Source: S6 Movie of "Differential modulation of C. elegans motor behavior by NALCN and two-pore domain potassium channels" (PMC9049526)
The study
The authors use genetics and behavioural scoring in C. elegans to ask how two-pore domain potassium channels (K2Ps, encoded by twk genes), which let potassium leak out of cells, and the NALCN channel, which lets sodium and other cations in, affect motor behaviour. They made presumptive loss-of-function (lf) mutations by CRISPR/Cas9 in twk genes expressed in neurons of the motor circuit, and scored body curvature and touch-triggered locomotion.

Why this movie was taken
It is the forward locomotion example for the twk-17(lf) mutant; a wild-type forward movie is provided separately. In the study's assays, young adults crawl on an NGM agar plate with a thin bacterial lawn, and forward movement is triggered by a gentle touch to the tail with a worm pick. Single view without fluorescent markers; no clock or scale bar is visible in the two frames seen, and the frame interval and scale are not stated.

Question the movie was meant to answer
How does a twk-17(lf) animal move forward, and what shape does its body take as it does so?

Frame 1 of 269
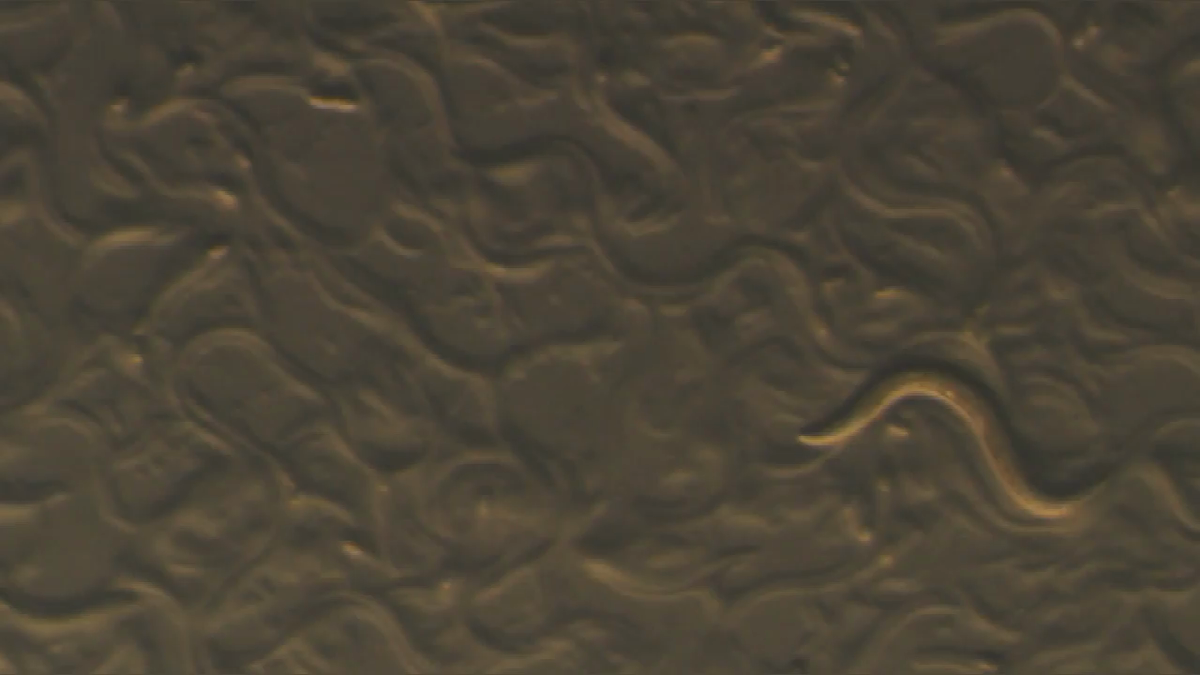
A young adult *C. elegans* crawls lying on its side, so the bends seen here are dorsoventral. Body-wall muscles run lengthwise in dorsal and ventral bands. Cholinergic motor neurons contract one side while GABAergic D-type neurons relax the side opposite. From other work, forward crawling relies on AVB interneurons and B-type motor neurons; B-type neurons sense bending in the segment ahead, which helps carry each bend from head to tail. Gentle tail touch activates PLM touch neurons, which favour this forward circuit. Thrust comes as the bends push against the groove the body presses into the lawn.

K2P channels leak potassium out and hold neurons near rest, opposing the depolarising NALCN leak. Losing TWK-17 should therefore make the neurons that express it more excitable, possibly deepening bends or changing their rhythm. The movie tests what that does to posture and propulsion.

Here the mutant holds a smooth S, with one strong bend followed by an opposite one, so dorsal and ventral muscles are contracting in alternating regions along the body, without coiling or obvious kinking. A single frame cannot establish direction, speed or whether the bends are exaggerated. Sinuous tracks in the lawn record earlier crawling, though not necessarily by this animal.

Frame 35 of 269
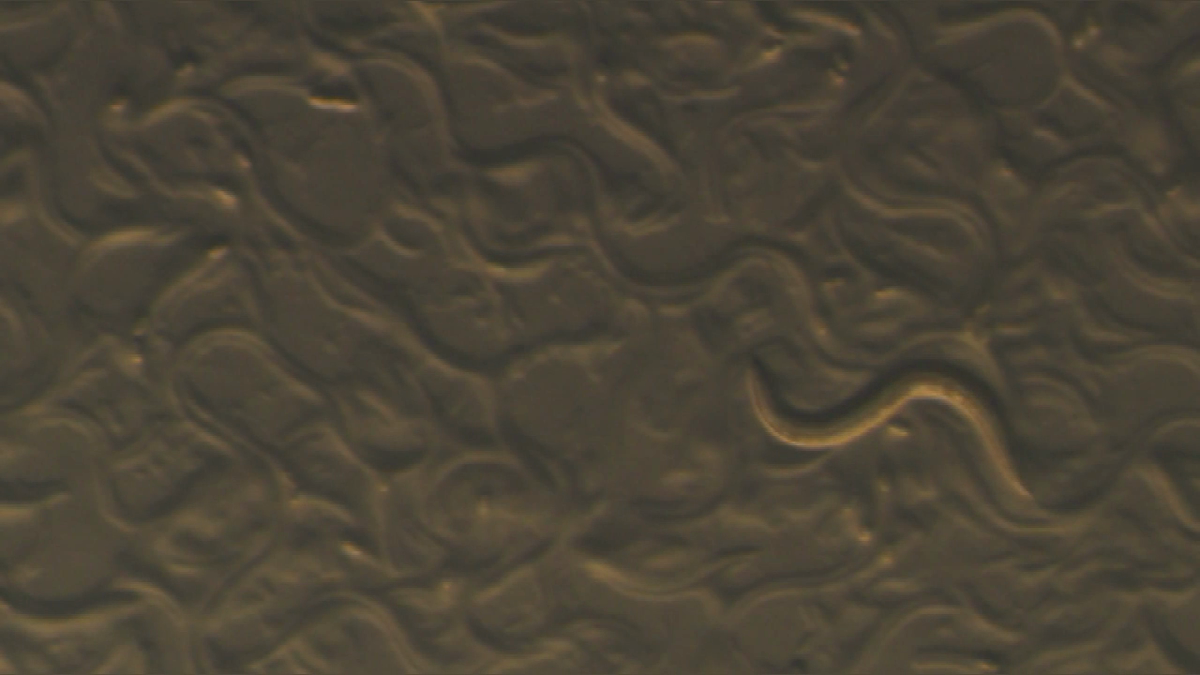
The mutant crawls forward by starting a new bend at the head and passing older bends toward the tail. The head swings toward the side opposite the mid-body bend, then pushes ahead and curls into a deepening arc. The body advances by roughly a quarter of its length. The mid-body bend stays almost fixed on the agar while the body slides through it, so that bend now lies farther back on the animal. The rear bend straightens as the tail is drawn out of it. This is propulsion with little slip.

From other work, head motor neurons such as SMD and RMD shape the head swing, and B-type neurons probably carry it rearward. Losing TWK-17 has therefore not blocked bend initiation or propagation here. The new anterior bend looks deep, which would fit more excitable motor circuits, but a normal head swing could look similar. The animal seems to hesitate at the start only because the first half-dozen images repeat. It moves at its later pace as soon as they change, so this is not a motor delay. No touch is visible.

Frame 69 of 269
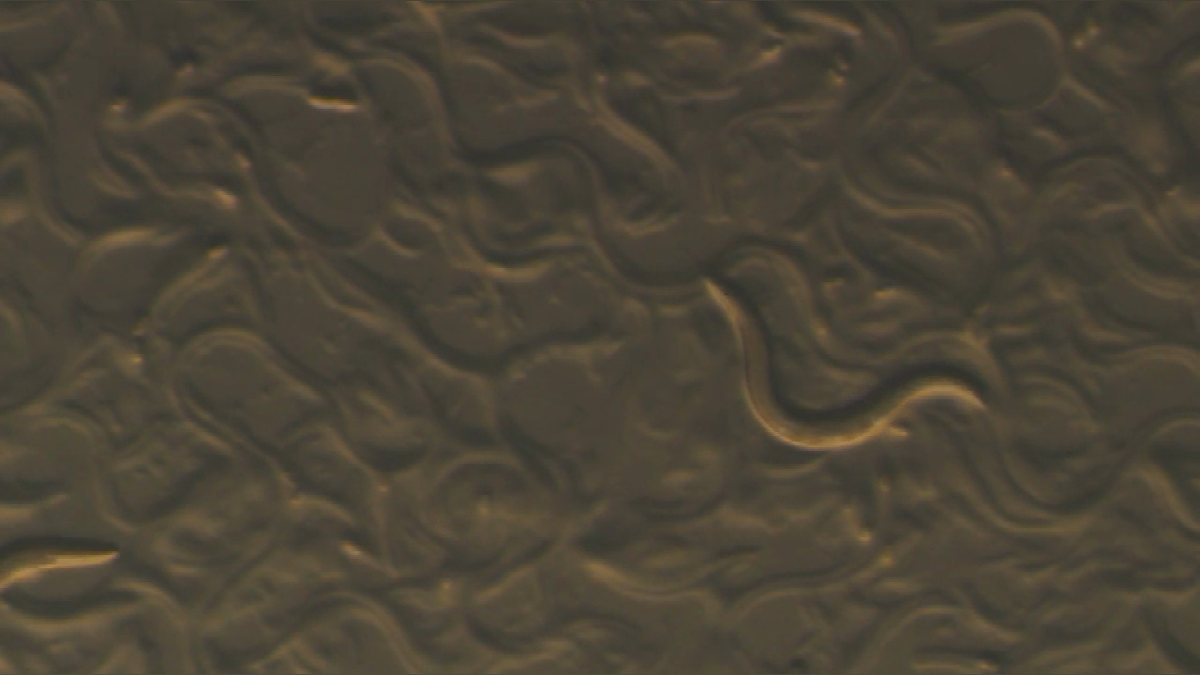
The mutant completes the other half of its undulation cycle, ending one head bend and starting the opposite one. The head first extends the existing arc, then from about halfway through the interval the nose turns to the opposite side, as expected when head motor neurons switch the dominant muscle side. Behind it, the earlier anterior arc stays anchored on the agar while the body slides through, so it now lies at mid-body, and the previous mid-body bend has reached the tail.

The animal advances about a quarter body length again, at a steady pace. Dorsal–ventral alternation and rearward propagation therefore persist without TWK-17. The mid-body bend stays deep, making exaggerated bending plausible, but wild-type comparison is needed.

A second worm enters at the opposite edge, its visible tip advancing roughly twice as fast. Its genotype and stimulus are unknown, so it is not a control.

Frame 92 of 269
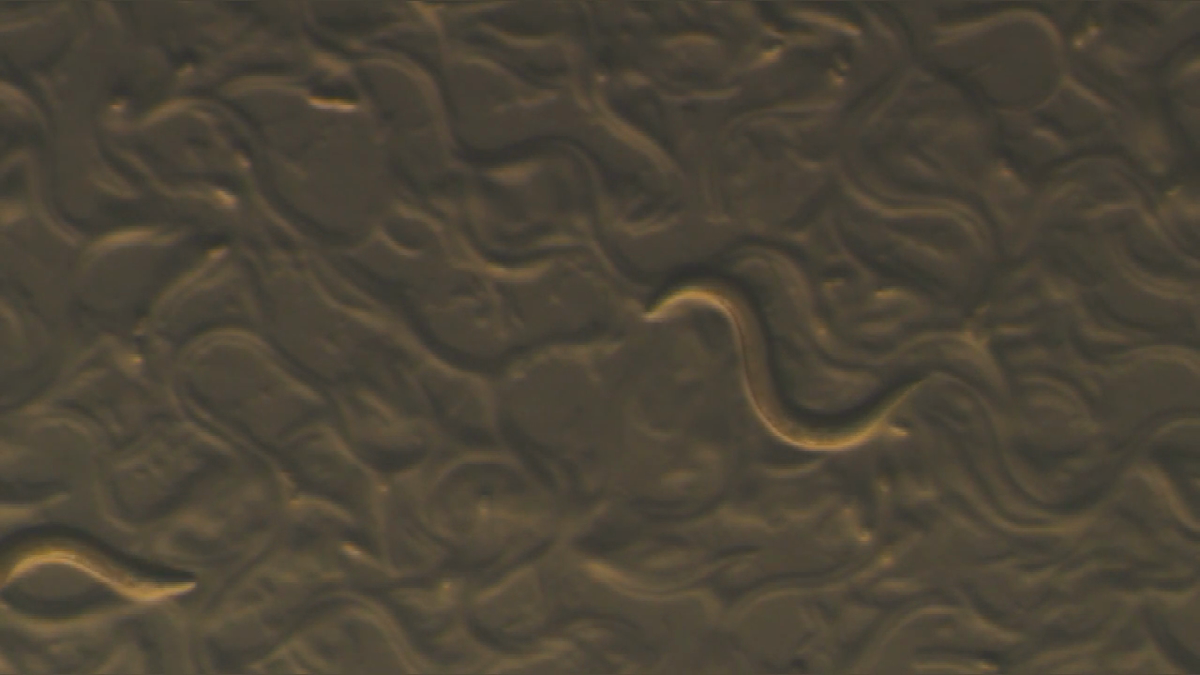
The mutant turns its latest head reversal into a full anterior bend, the next half-wave in its forward cycle. The nose, which had just begun turning, swings across and curls over until a tight arc lies behind it. Muscles on the inner side are probably contracting while D-type neurons relax those opposite. The deep bend behind it stays anchored on the agar as the body slides through it, so it now occupies the posterior half, and the old tail bend is pulled almost straight.

The animal advances about one-sixth of its length in a shorter interval, so its pace is close to before. Both worms halt on exactly the same images, about two in every five, because those images are repeats. The small spurts are therefore video timing, not motor rhythm.

Another deep head bend makes strong bending look repeatable, compatible with greater excitability without TWK-17, though still unproven without wild type. The second worm's leading end also bends one way then back, and now covers a similar distance, so its earlier speed advantage has not persisted.

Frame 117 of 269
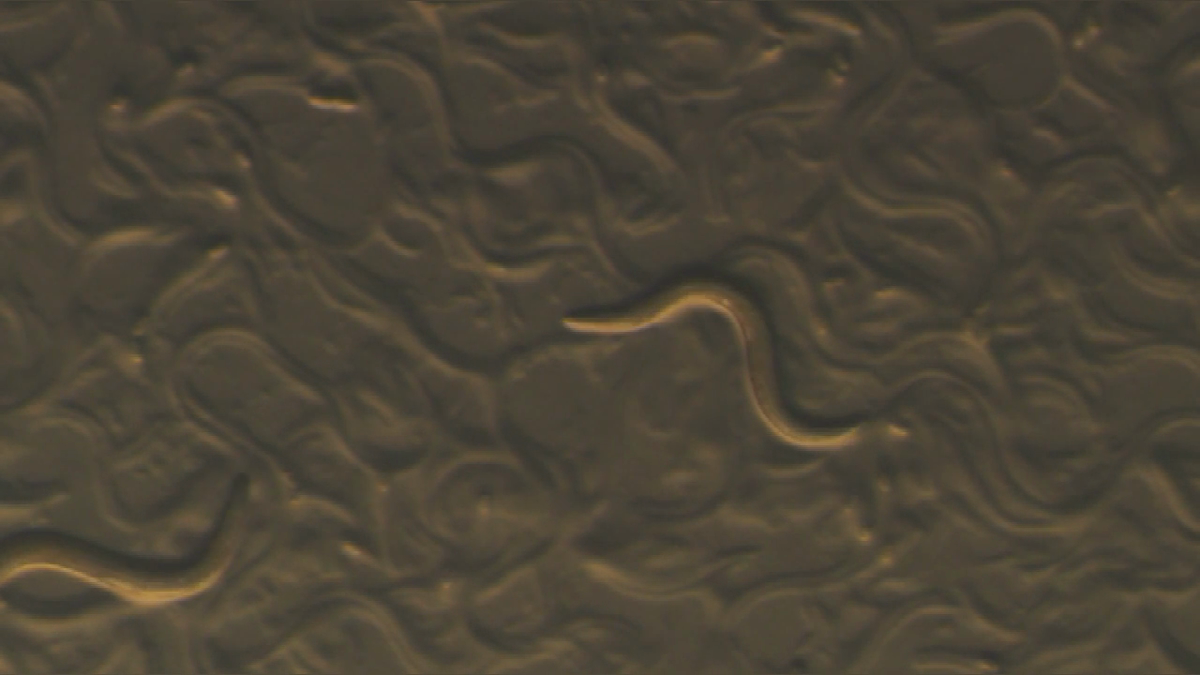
The mutant switches its head bend again, so dorsal–ventral alternation continues without TWK-17. Early in the interval the nose stops curling into the anterior arc and levels out, then tips the opposite way, leaving a shallow counter-bend along the advancing head. Head motor neurons have probably shifted excitation to the other muscle side, while B-type and D-type neurons maintain the arc behind.

That arc keeps its place and much of its depth on the agar as about one-fifth of a body length slides through it. The rear bend also holds its place while the tail is drawn into it, leaving its old groove empty. Traction therefore remains good, at about the earlier pace.

The new head bend is much shallower than the arc behind it. It may still be developing, but it cautions against calling every bend exaggerated. The second worm curls its leading end sharply and slows somewhat late while the mutant continues steadily, so the two animals change pace independently.

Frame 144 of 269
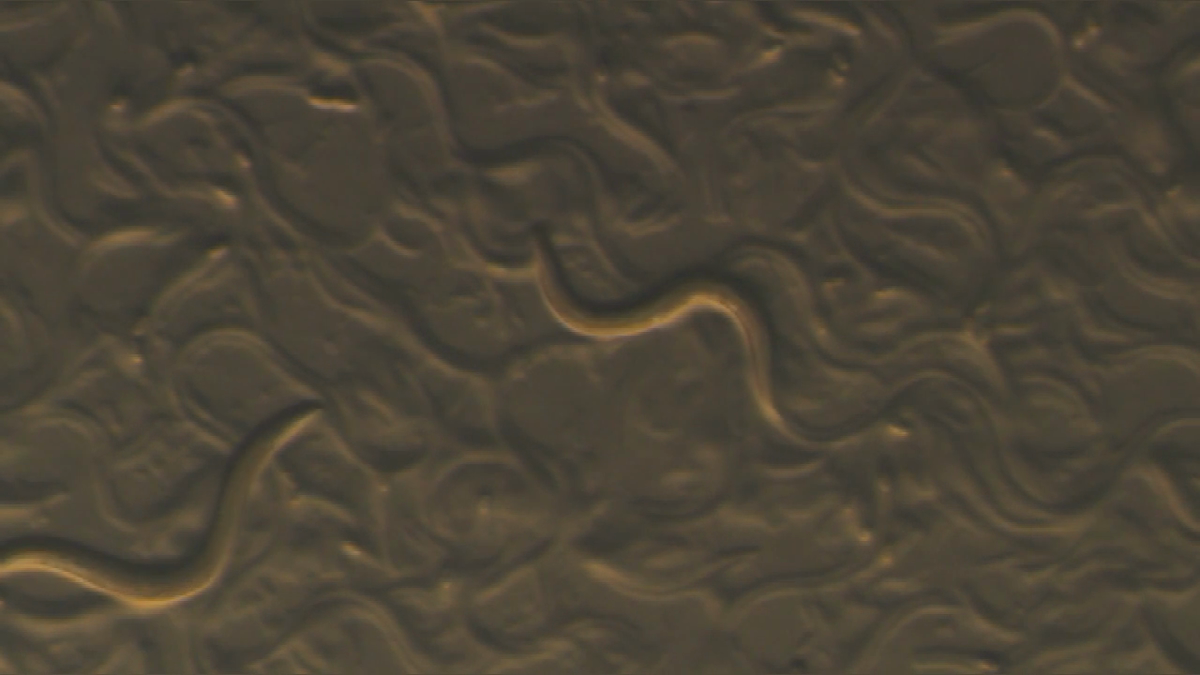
The mutant turns the shallow head bend from the last note into a full anterior arc, so that bend was still developing rather than being an unusually weak one. The nose tips steadily across until it points almost at right angles to its earlier heading. It then mostly pushes straight ahead, with the arc left behind it on the agar. Muscles on the inside of the arc probably hold their contraction while segments just behind pick it up, perhaps through stretch-sensing B-type neurons.

The older, opposite arc stays anchored at mid-body, and the tail slides most of the way out of the rear bend along the groove. The animal advances about one-fifth to one-quarter of its length, near its earlier pace, so propagation and traction still hold without TWK-17. Deep bends have now formed repeatedly on both sides, which argues against a one-sided bias. Whether they exceed wild type remains open.

The second worm advances slowly at first, then about twice as fast as it reverses its head bend. The mutant keeps its pace throughout, so this change belongs to the second worm alone.

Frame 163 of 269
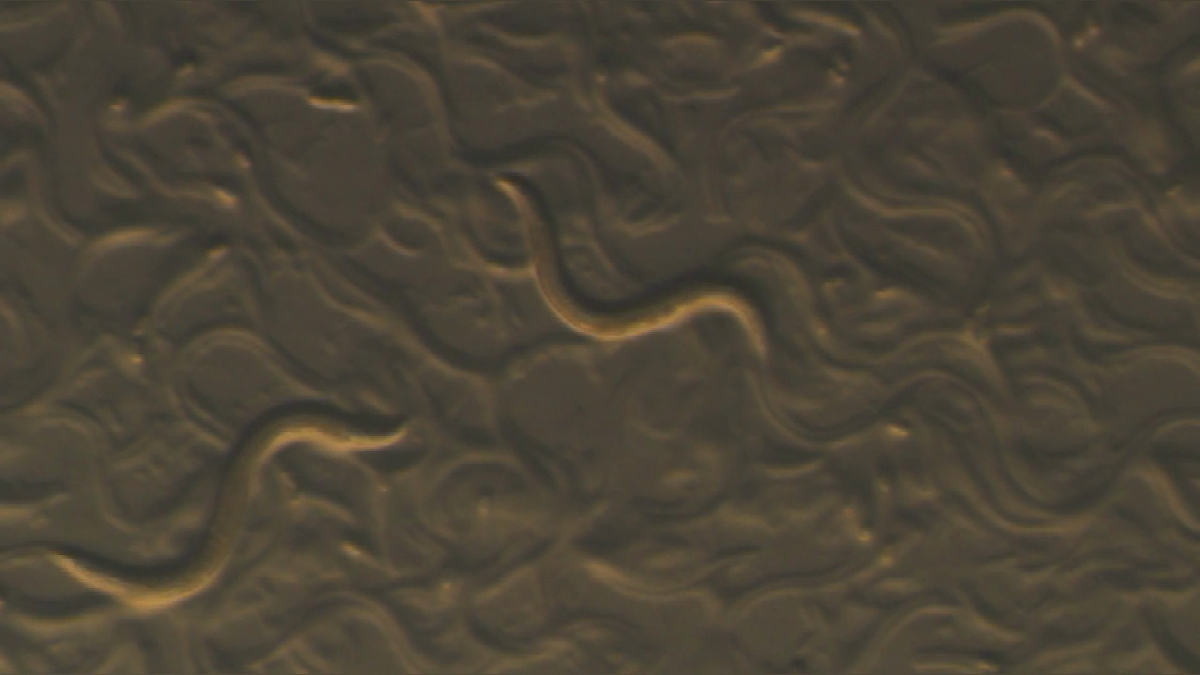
The mutant starts another half-wave by reversing its head bend. The head first continues out of the deep anterior arc, and only late in the interval does the nose tip to the opposite side, so the new bend is still small. Head motor neurons such as SMD and RMD have probably just switched muscle sides. Behind the head, the arc stays anchored on the agar while the body slides through it, and the tail is drawn up its groove into the last bend. The reversal again follows a fully formed arc, so the alternating head rhythm persists without TWK-17.

The mutant advances about one-sixth to one-fifth of its length, spread fairly evenly across the interval. Its head therefore changes side without a pause in the body's forward slide, as expected when bends already anchored behind the head keep supplying thrust. The second worm, now wholly visible, advances less early and more late, as its head bend forms and begins to reverse.

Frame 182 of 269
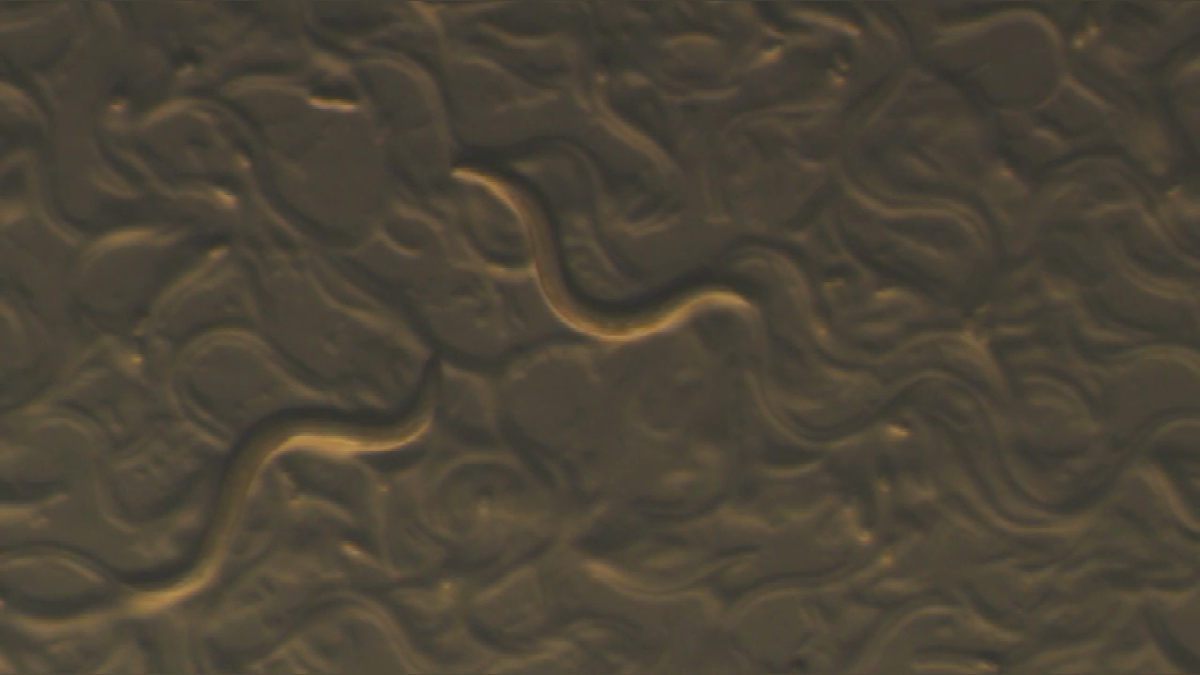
The mutant carries its new half-wave forward, building the small head bend of the last note into a clear anterior bend. The nose keeps turning as it advances, until the head lies strongly angled to the segment behind it. Head motor neurons probably still favour the new inner muscle side, while B-type and D-type neurons maintain the opposite arc behind. That deep arc stays anchored on the agar as the body slides through it, and the tail is drawn up out of the rear bend, which flattens on the animal while its groove remains. Head bending and mid-body traction thus remain coupled without TWK-17.

The animal advances about one-eighth of its length, slower than in the previous interval. The body slides steadily, and the only complete stops are repeated images on which both worms halt. Allowing for these, the mutant's pace has still dropped by about a quarter from a brief high, a modest variation that need not be a change in motor rhythm. The second worm turns its head sharply while its own body bends stay in place.

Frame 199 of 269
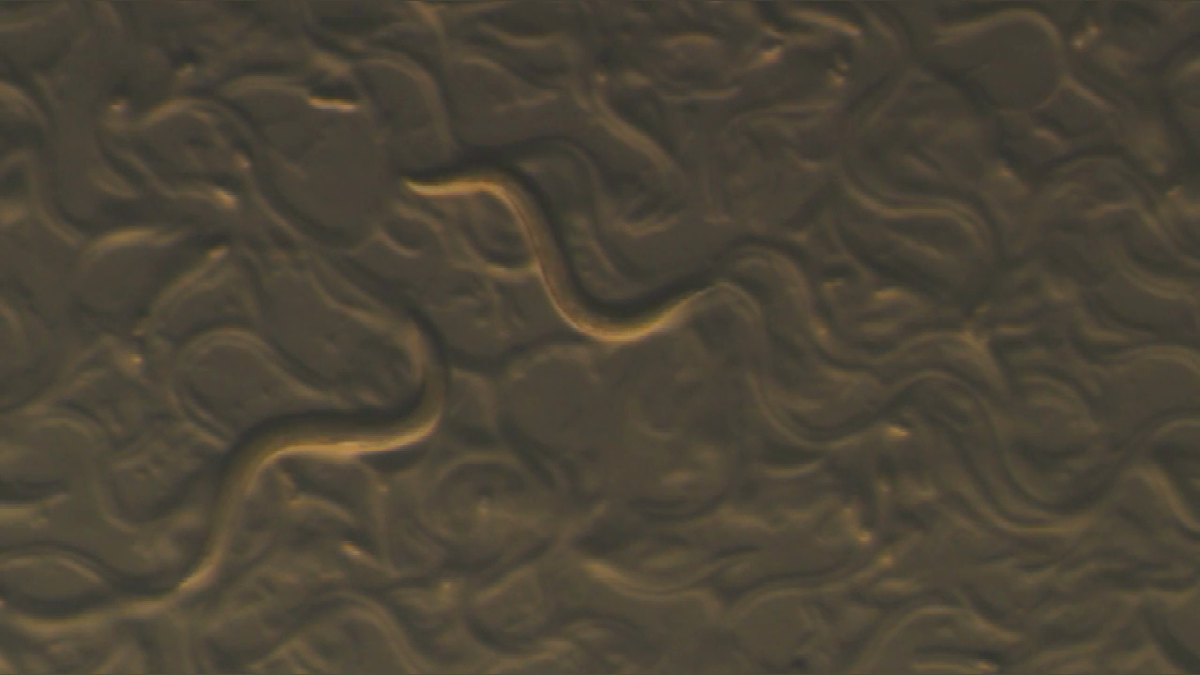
The mutant finishes this half-wave and is just starting the next. The nose first swings on across, closing the anterior bend into a rounded arc. It then levels out, and by the end its tip lifts slightly toward the opposite side. Head motor neurons have probably begun shifting excitation to the other muscle band, but the counter-bend is so small that this is only a likely onset. Behind the head, the new arc now stays in place as the body starts feeding through it, and the deep opposite bend holds its position on the agar. The tail leaves the last rear bend, whose groove remains behind it.

The animal advances about one-eighth of its length. The nose gains less ground in the second half, when it is lifting sideways, but the tail keeps sliding at almost the same rate, so the body does not stall. Thrust therefore continues from the anchored bends while the head changes side. The second worm curls its head into a tight arc. The turn-then-reverse sequence without TWK-17 continues, and no coiling or slipping appears.

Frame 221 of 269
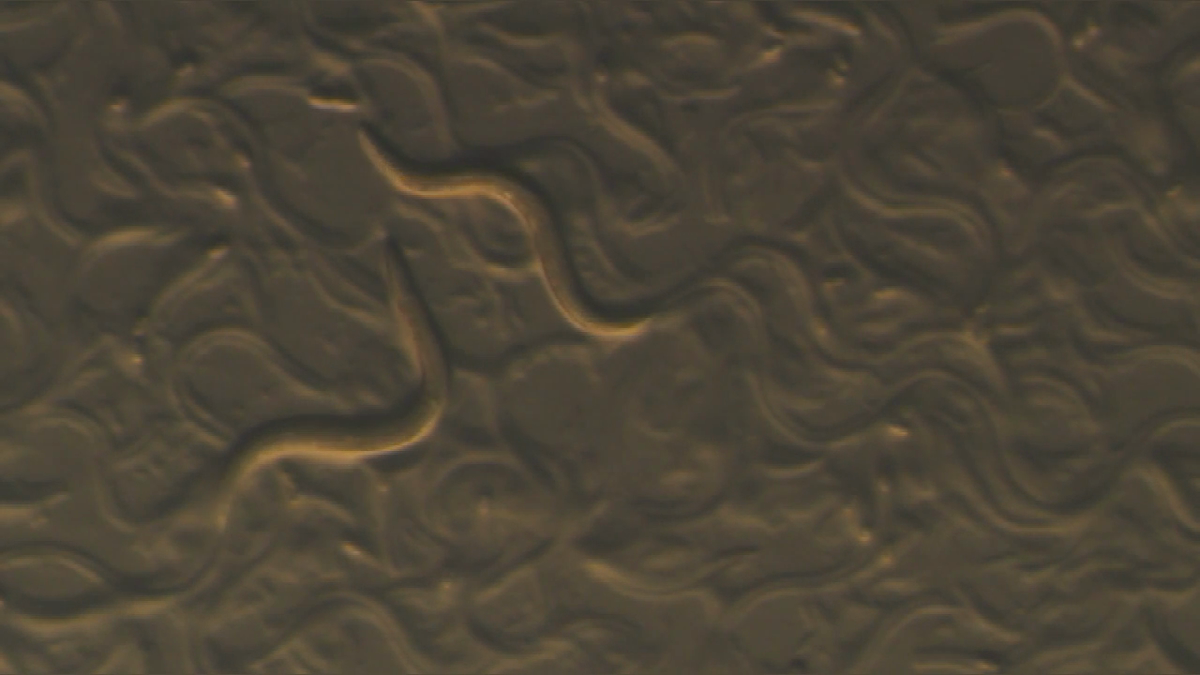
The mutant commits to the next half-wave, so the slight nose lift in the last note was a true bend onset. The nose keeps tipping the same way throughout, at first mostly swinging aside and then pushing ahead, until the head stands at a clear angle to the level segment behind it. Head motor neurons such as SMD and RMD have probably moved excitation fully to the other muscle side, and that drive should next pass to the B-type neurons.

The previous anterior bend stays anchored on the agar and now sits behind the head. The deep mid-body bend also holds its place, becoming the tail bend as the tail slides along the groove. The animal advances about one-sixth of its length, again with little slip. The tail slides at least as fast early as late, so the body keeps moving while the nose gains little ground. Without TWK-17, switching the head bend therefore does not interrupt propulsion.

The second worm opens its tight head curl and keeps advancing toward the mutant.

